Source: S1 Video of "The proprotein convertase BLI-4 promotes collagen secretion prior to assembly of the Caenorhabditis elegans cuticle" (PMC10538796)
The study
The authors examine how the first external cuticle, a collagen-based matrix, is made in Caenorhabditis elegans embryos, and test the role of BLI-4, a furin-like protease of the proprotein convertase (PCSK) family. They combine bli-4 mutants with live imaging.

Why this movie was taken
It is part of the basic description of embryos lacking BLI-4. A single bli-4(cs281) embryo inside its eggshell is filmed; cs281 is a frameshift in an exon shared by all isoforms and is treated as a null. A companion movie shows a sibling carrying a bli-4+ rescue transgene. One panel, greyscale transmitted light (it looks like DIC), no fluorescent marker. Embryos were filmed at 12°C, with 20 planes 0.5 µm apart every 15 min; how planes were chosen for the movie is not stated. The printed clock starts at T = 0, labelled 1.5 fold, and reads T = 660 in the last frame; the unit is not printed but the related figure uses minutes. Scale bar 10 µm.

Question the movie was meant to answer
How do the shape and appearance of an embryo without BLI-4 change over time from the 1.5-fold stage?

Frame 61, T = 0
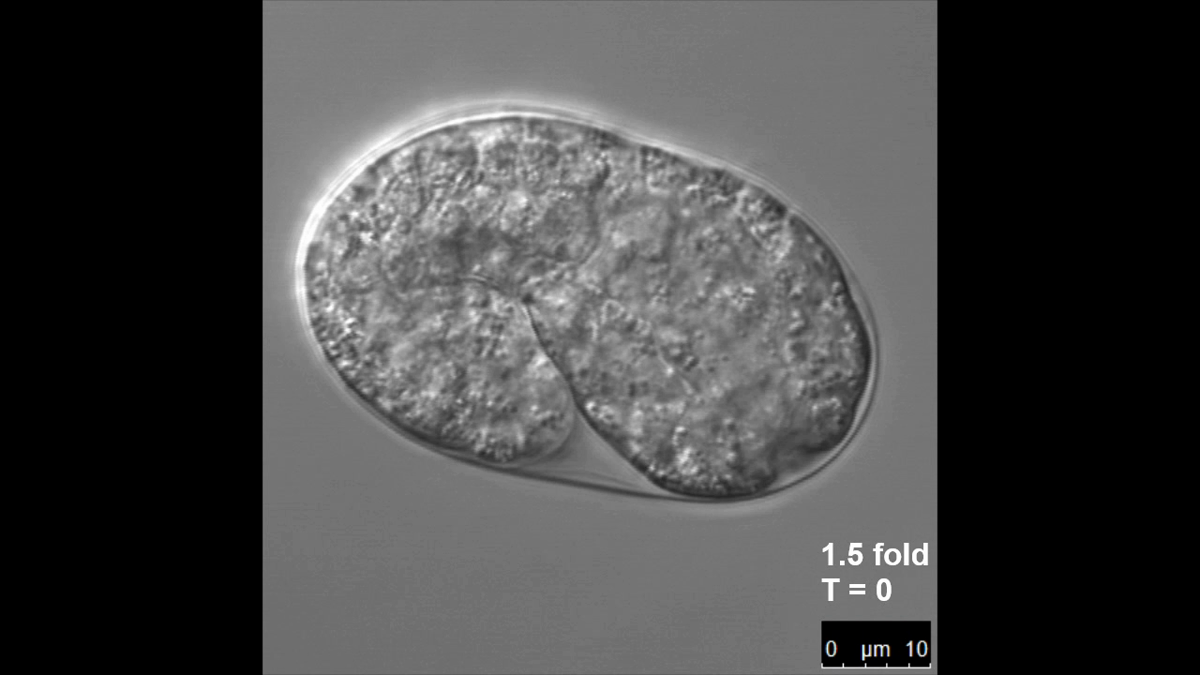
The embryo is a worm being moulded from an ovoid inside a fixed eggshell. From other work, epidermal cells enclose the body, and their circumferential actin bundles and actomyosin tension squeeze it thinner and longer. After about two-fold, contracting body-wall muscles coupled to the epidermis help drive further lengthening. The epidermis also secretes matrix from its apical, outward-facing surface: first a transient precuticle, which helps hold shape, then the collagen cuticle that takes over as the lasting exoskeleton. Many cuticle collagens carry furin-type cleavage sites, making them likely substrates of BLI-4. Filming a null asks which steps of shaping, or of keeping shape, need this protease; matrix itself is not labelled here, so shape is the readout.

At this point the embryo has already enclosed and begun elongating without zygotic BLI-4. Its tail has bent ventrally and grown back beneath the body, so a sharp cleft separates it from the broader head end, with a small fluid-filled gap where the two meet the shell. The body is still thick and fills most of the shell, and its outline is smooth and unbroken. A faint line inside the head is probably the developing pharynx. Nothing looks clearly abnormal yet, as expected if BLI-4 matters mainly later.

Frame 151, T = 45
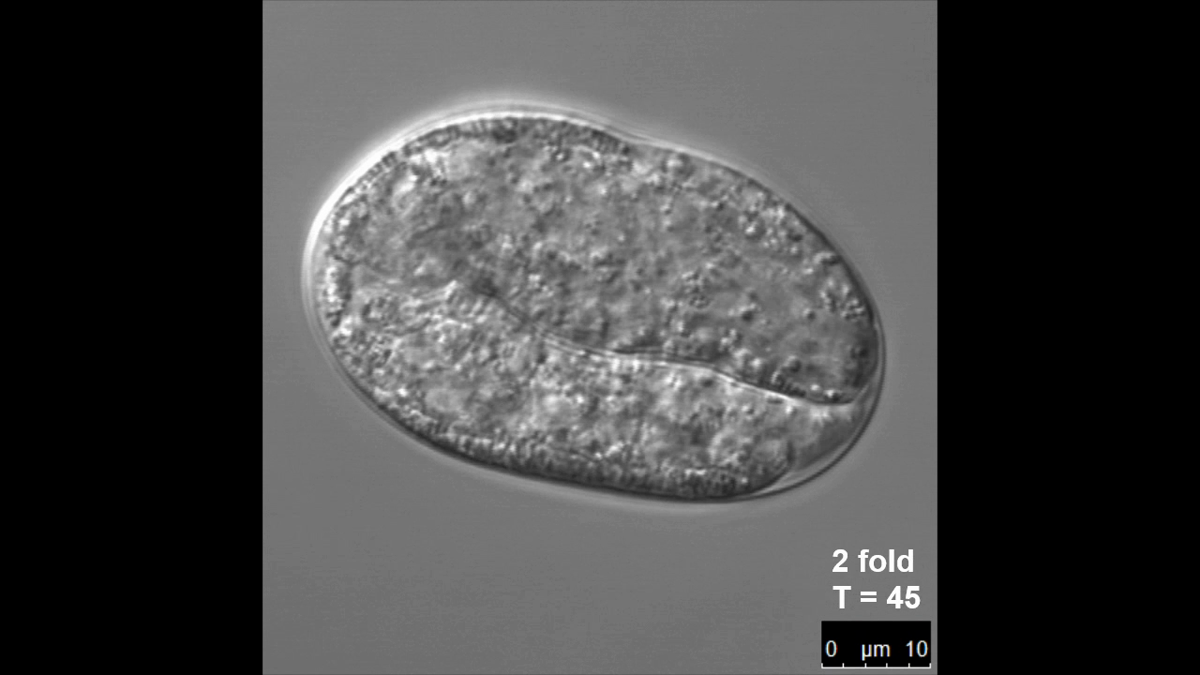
The embryo has reached two-fold on schedule, so the epidermis can drive this first half of elongation without zygotic BLI-4. The tail has advanced forward beneath the belly from mid-body to nearly level with the head end, and the ventral cleft now runs most of the shell's length between two thick limbs of the body. The embryo cannot get longer within the shell without folding, so lengthening appears as tail advance and thinning of the trunk.

The likely motor is the epidermal actomyosin squeeze already described. In other work, embryos with paralysed muscle also reach about two-fold, so this stage tests the epidermis more than muscle. The head has also shifted within the shell; early twitching or a roll of the body could do this, and images 15 minutes apart cannot separate them from a different focal plane.

The outline remains smooth, without bulges or rupture. Any precuticle present is evidently adequate so far, while the collagen cuticle is probably not yet needed.

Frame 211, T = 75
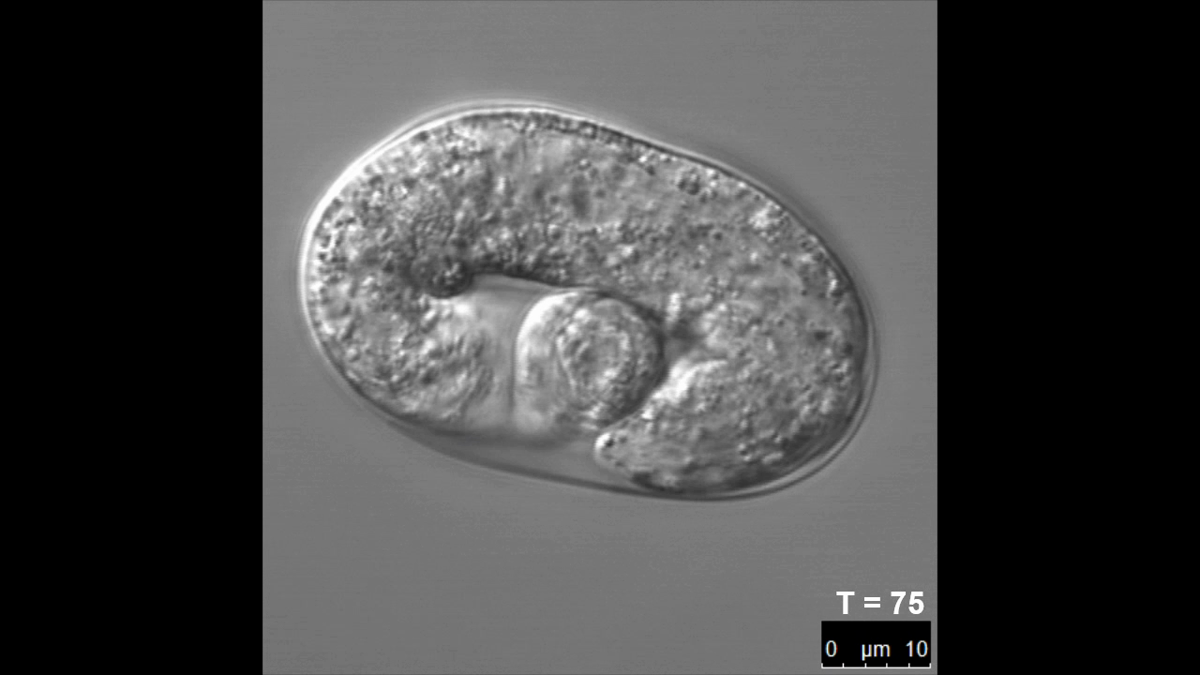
The embryo has passed two-fold and now lies as a thinner, coiled worm, so muscle-assisted elongation apparently also starts without zygotic BLI-4. The printed label calls it three-fold by T = 60. By T = 75 one end has curled round inside the shell and tapers to a tip, while another stretch of body crosses the focal plane as a rounded profile. The ring inside that profile is probably the gut or pharynx in section.

In other work, embryos with failed muscle or muscle–epidermis attachment stall near two-fold. Getting past that stage therefore suggests that both work here. The change in posture within 15 minutes fits muscle-driven rolling, though no twitch is resolved and a shift of focal plane may contribute. It also leaves unclear whether the tapered end is head or tail.

Fluid gaps have opened between the body limbs as the body thins and refolds. The outline remains largely smooth; a small knob at the inner bend could be compressed epidermis or an overlapping fold. Shape maintenance, the more likely BLI-4-dependent step, is still untested.

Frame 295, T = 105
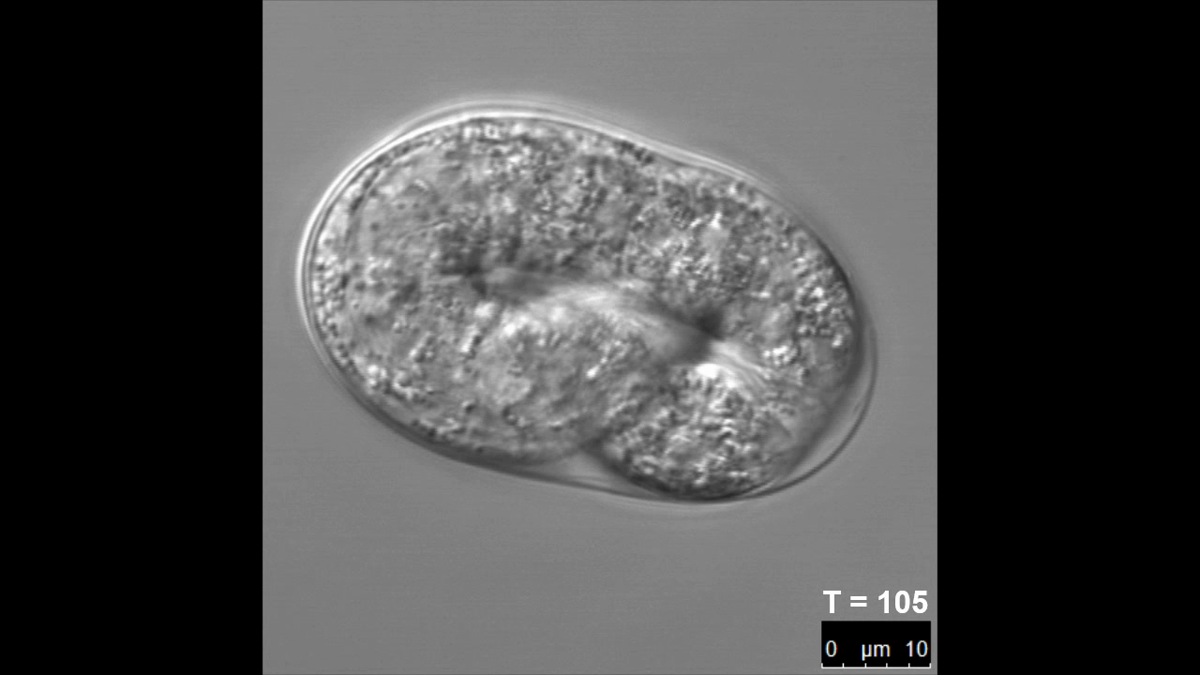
The embryo keeps changing posture inside its shell, so its body-wall muscles are probably still contracting and pulling on the epidermis without zygotic BLI-4. At T = 90 a blunt stretch of body fills the ventral side and meets the opposite, curled limb across a narrow cleft. By T = 105 that arrangement is gone: the limbs cross obliquely, a coarsely granular stretch lies in the fold, and fluid separates the body from the shell at one pole. Changes this large within 15 minutes fit rolling and sliding better than growth alone, although a different focal plane could account for part of them.

The granules are probably gut granules in intestinal cells brought into focus, so they need not signal damage. Overlapping limbs make body length unreadable here, and further elongation cannot be confirmed. The visible body margins remain smooth, with no rupture or clear bulge, so the epidermis and any precuticle still appear to withstand this bending. Lasting shape maintenance remains untested.

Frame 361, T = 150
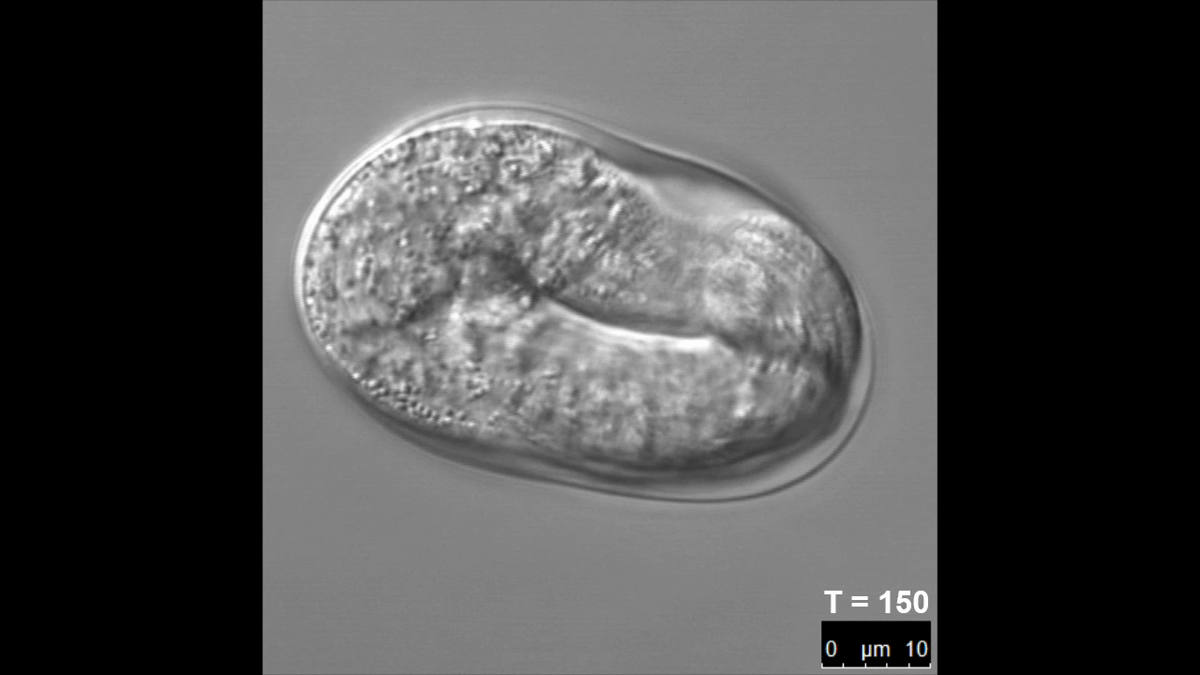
The embryo keeps rolling and refolding, so its body-wall muscles probably still contract against an epidermis that transmits the force. At T = 120 one limb ends beneath the other in a small rounded knob. By T = 135 the knob is gone from there, two broad limbs lie side by side across an open cleft, and a similar small profile sits at the opposite pole. Both are probably the tail tip or a fold in section. Because neither persists in place, they are weak evidence for a bulge.

At T = 135 one limb shows fine, closely spaced oblique lines. These may be circumferential epidermal actin bundles or the furrows over them, though muscle is possible and DIC shading exaggerates lines in this direction.

By T = 150 the body has drawn away from the shell at a shallow dip on its outer side, leaving a fluid pocket. A bend or local muscle contraction explains this as well as a weak surface would. The limbs are not clearly thinner, and no rupture is visible.

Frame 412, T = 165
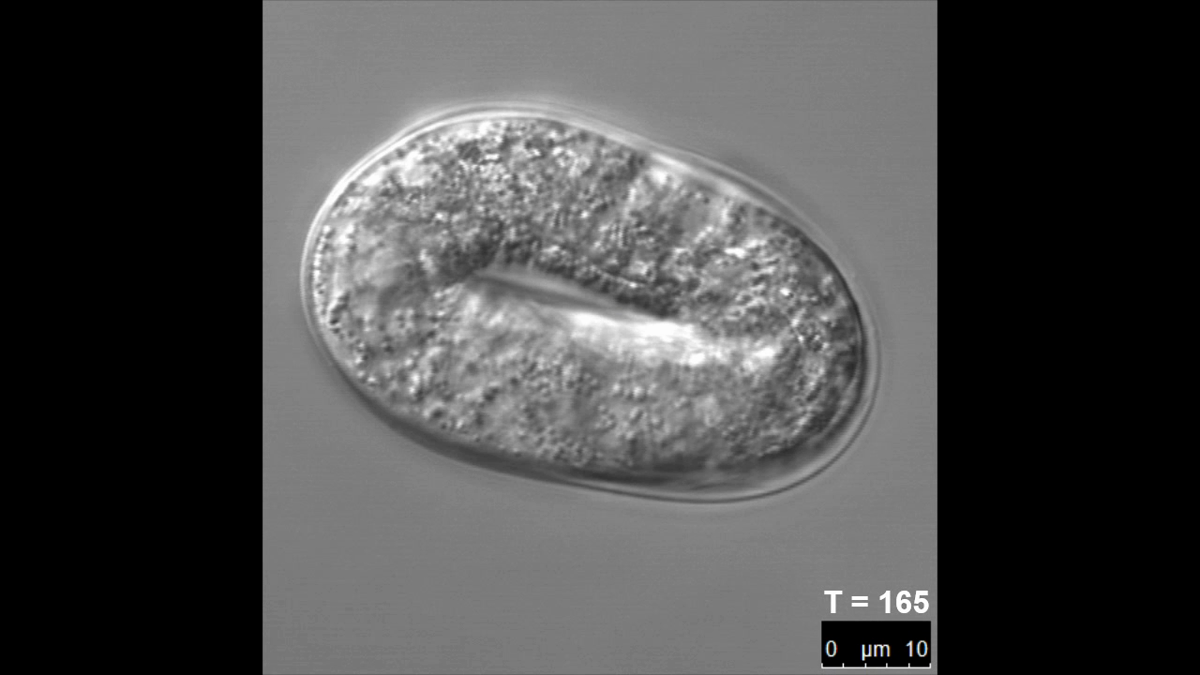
The embryo has shifted again inside the shell, and the shallow dip in its outer side at T = 150 has gone. The body now lies against the shell there and the fluid pocket has closed. This reversal favours a temporary bend or muscle contraction over a lasting collapse of the surface, although a different focal plane could also hide the dip. Muscle and epidermis are therefore probably still working together without zygotic BLI-4.

Two broad limbs still face each other across a narrow cleft, and neither is clearly thinner, so further elongation is not evident. Granules now show across most of both limbs; intestinal granules and epidermal cytoplasm near the surface could both contribute, and nothing singles them out as damage. Short, closely spaced parallel lines on one limb resemble those at T = 135, which weakly supports ordered epidermal actin bundles or furrows. The body margins show no rupture, and long-term holding of shape remains untested.

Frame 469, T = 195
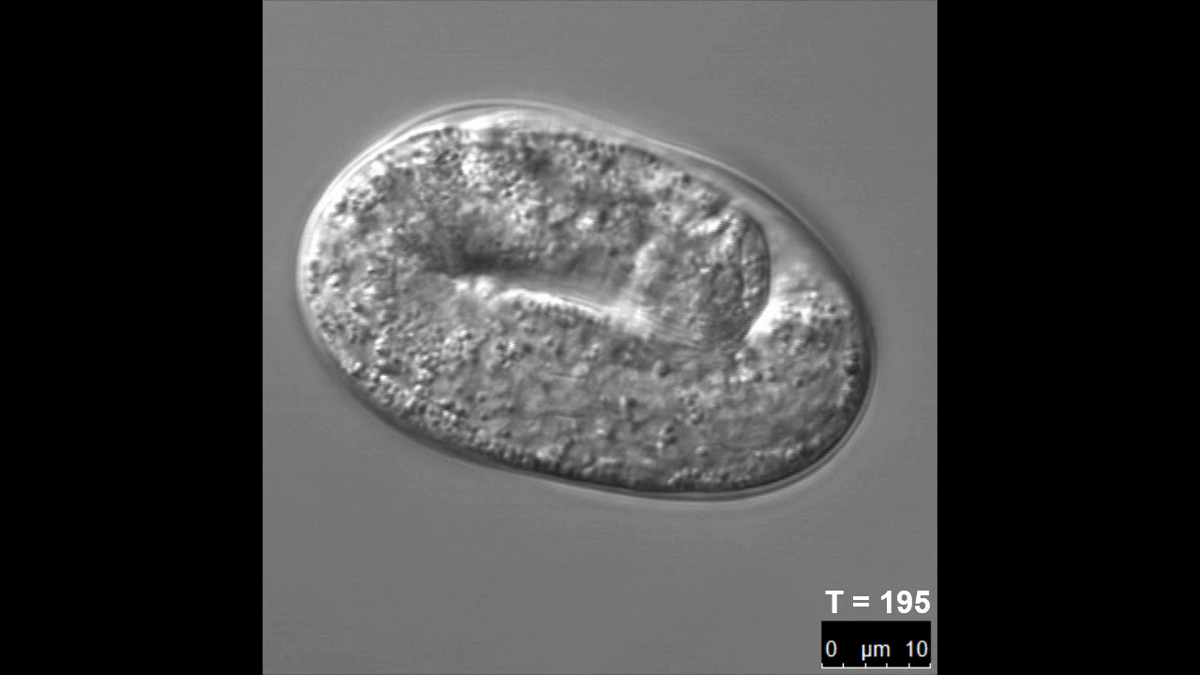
The embryo is still turning over inside its shell, so body-wall muscle and epidermis probably remain mechanically coupled without zygotic BLI-4. At T = 180 a rounded body profile sits against the ventral shell, and fluid separates the body from the shell at the opposite pole. By T = 195 both are gone: a blunt, smoothly rounded end lies in the crook of the longer limb, which curves round the pole beyond it. This could be either end of the body, or a fold passing out of focus, since breadth alone does not tell head from tail. A different focal plane may also exaggerate the change.

Small, regularly spaced bumps now line the limb's edge along the cleft. They could be epidermal furrows over circumferential actin bundles seen edge-on, which would fit the earlier parallel lines, though a row of granules is possible. The limbs remain about 15 µm broad, so further elongation is not evident, and the surface shows no rupture or persistent bulge.

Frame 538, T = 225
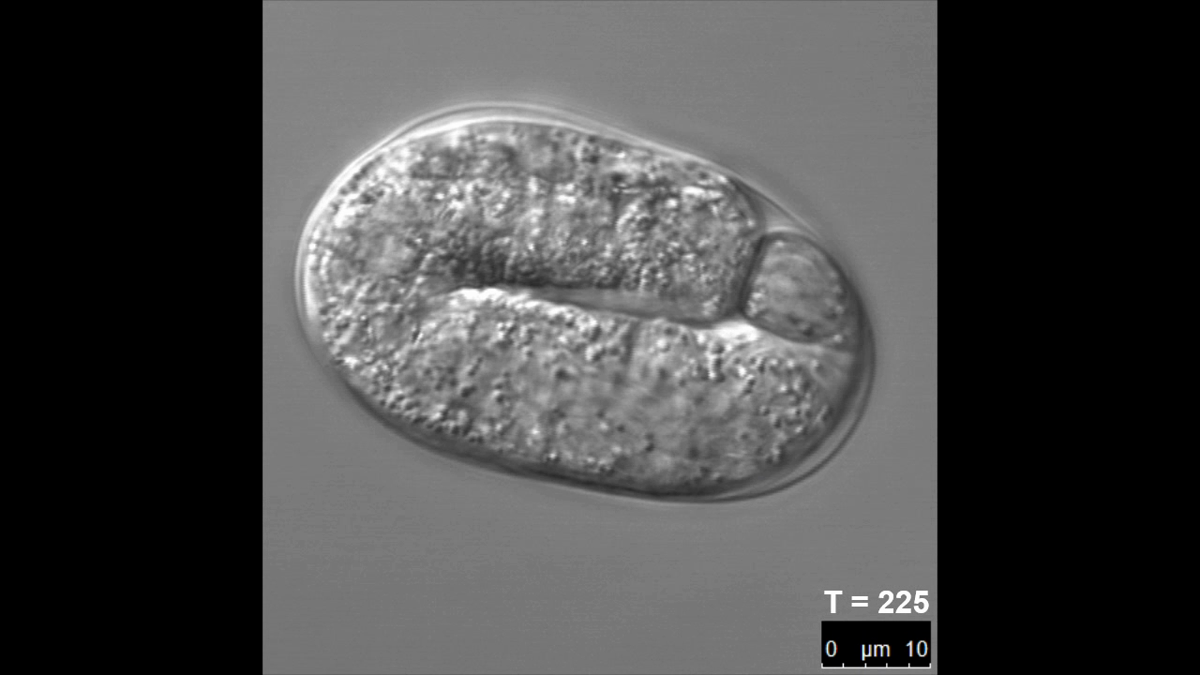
The embryo is still repacking itself within the shell, so muscle contraction and its transmission through the epidermis probably persist without zygotic BLI-4. At T = 210 the body has pulled back from the shell at both poles, and one limb ends in a squarish face against the other. By T = 225 a separate rounded profile, roughly 10 µm across, occupies the space beyond that face. It is probably one end of the body, nose or tail, or another loop, cut by the focal plane; its clean border and the matching flat contact argue against leaked tissue.

This profile is narrower than the two main limbs, but either tapering end would be too, so it does not prove further elongation. The limbs themselves are about 15–16 µm thick, so there is no clear sign yet of shape being gained or lost. Fine regular marks along the blunt end at T = 210 and faint parallel bands in the new profile again fit circumferential epidermal organisation. Small indentations beside the cleft at T = 210 are not seen at T = 225, consistent with transient buckling during bending. The surface has not visibly ruptured.

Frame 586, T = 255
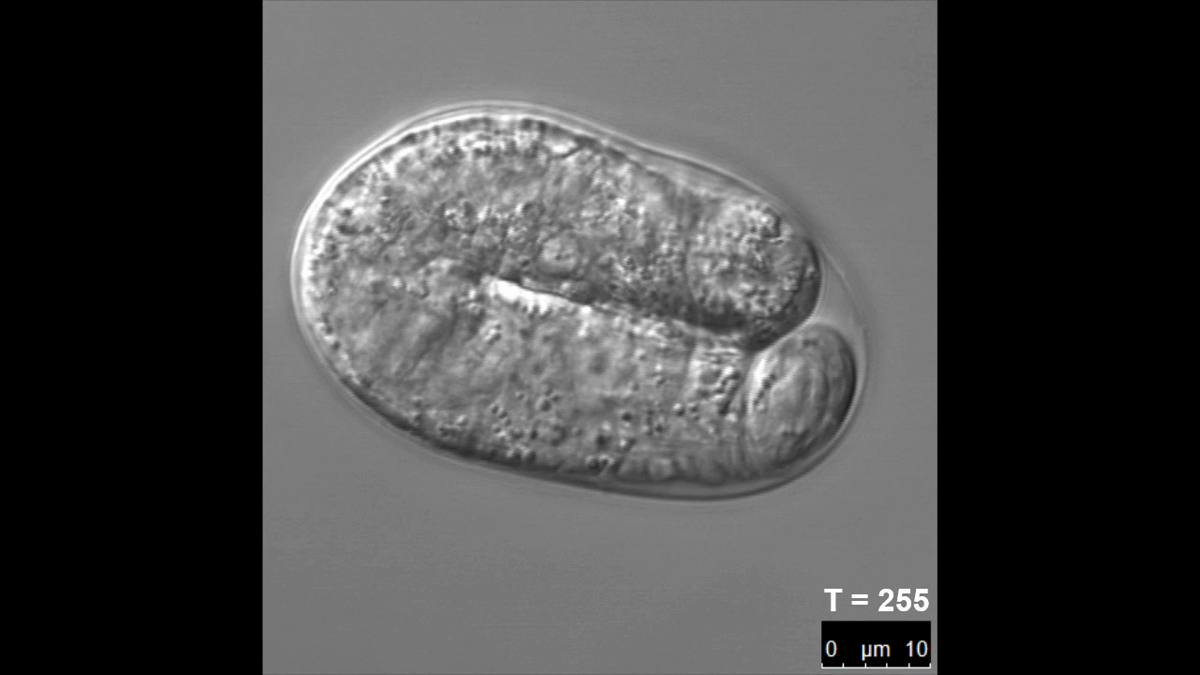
The embryo keeps turning and refolding inside its shell, so muscle contraction probably still reaches the epidermis without zygotic BLI-4. At T = 240 both limbs end bluntly, with a small rounded profile wedged between them and fluid filling the pole. By T = 255 a similar profile, about 9 by 13 µm, lies against the end of the ventral limb. Curved lines inside it suggest organised tissue, perhaps gut lumen or muscle, which strengthens the view that this is a loop or end of body and not leaked tissue.

The body margin now carries closely spaced bumps along its outer side, and rows of dots encircle the opposite limb's rounded end. Both fit circumferential epidermal furrows, although granules may contribute. Smooth round discs, some with a dark centre, are probably nuclei of intact cells.

The shell and body dip together on the outer side, plausibly because the worm presses on the shell elsewhere. The ventral limb is still about 15–16 µm thick, close to the 14–15 µm of the rescued sibling at the same clock time, so up to now its shape is neither clearly improving nor clearly failing. No rupture is visible.

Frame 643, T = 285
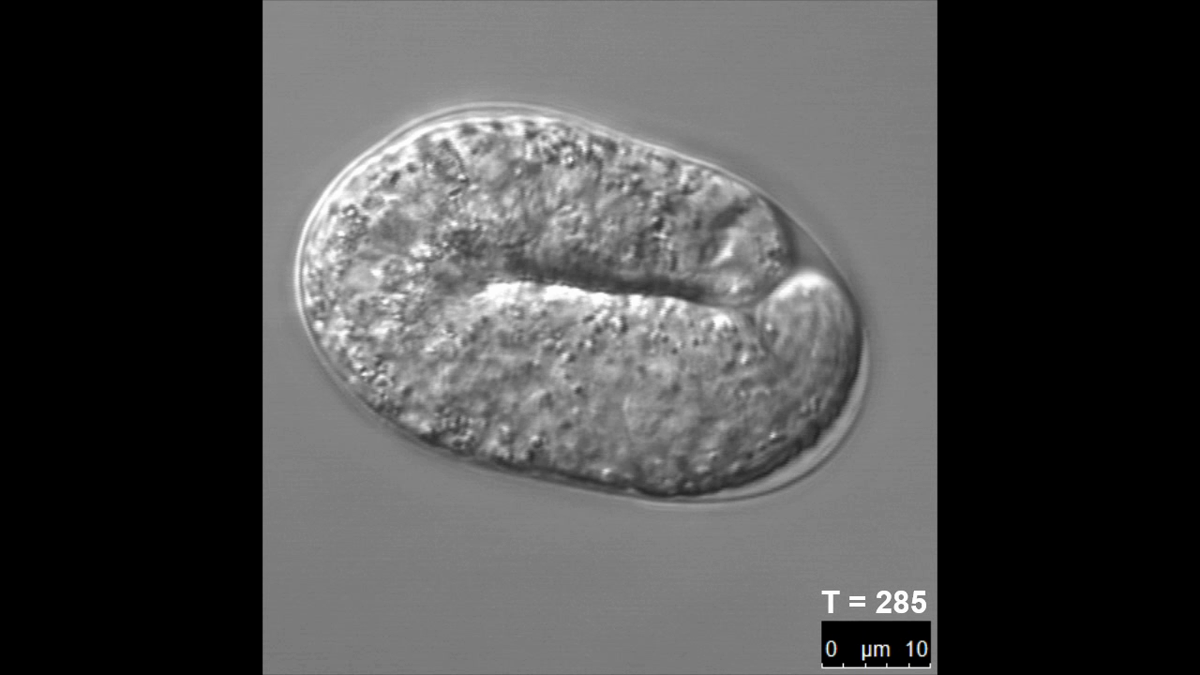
The embryo is still bending and sliding inside its shell, but its trunk is now thickening, the first sign that it cannot hold its shape without zygotic BLI-4. The ventral limb widens from about 15–16 µm at T = 255 to about 18 µm at T = 270–285, while the rescued sibling stays near 14–15 µm at these times. A trunk of fixed volume must shorten as it widens, so this fits elongation beginning to reverse, probably from poor matrix support; a wider stretch of body sliding into this place, or overlap, could contribute.

By T = 270 the separate profile at the pole has given way to a finely lined stretch that curves on from the ventral limb, and by T = 285 it ends in a smooth, rounded tip tucked against the other limb. The earlier profile was therefore probably this narrow end of the body, not leaked tissue. Curved lines across the bend could be epidermal furrows or muscle.

At T = 270 the body edge behind the bend also rises into a granular, rounded lump about 5 µm across, which is not seen at T = 285, perhaps because it lies out of focus. The other limb's blunt end shows a short internal slit at T = 285, perhaps a gut lumen or a fold. A fluid crescent separates the outside of the bend from the shell. No rupture is visible.

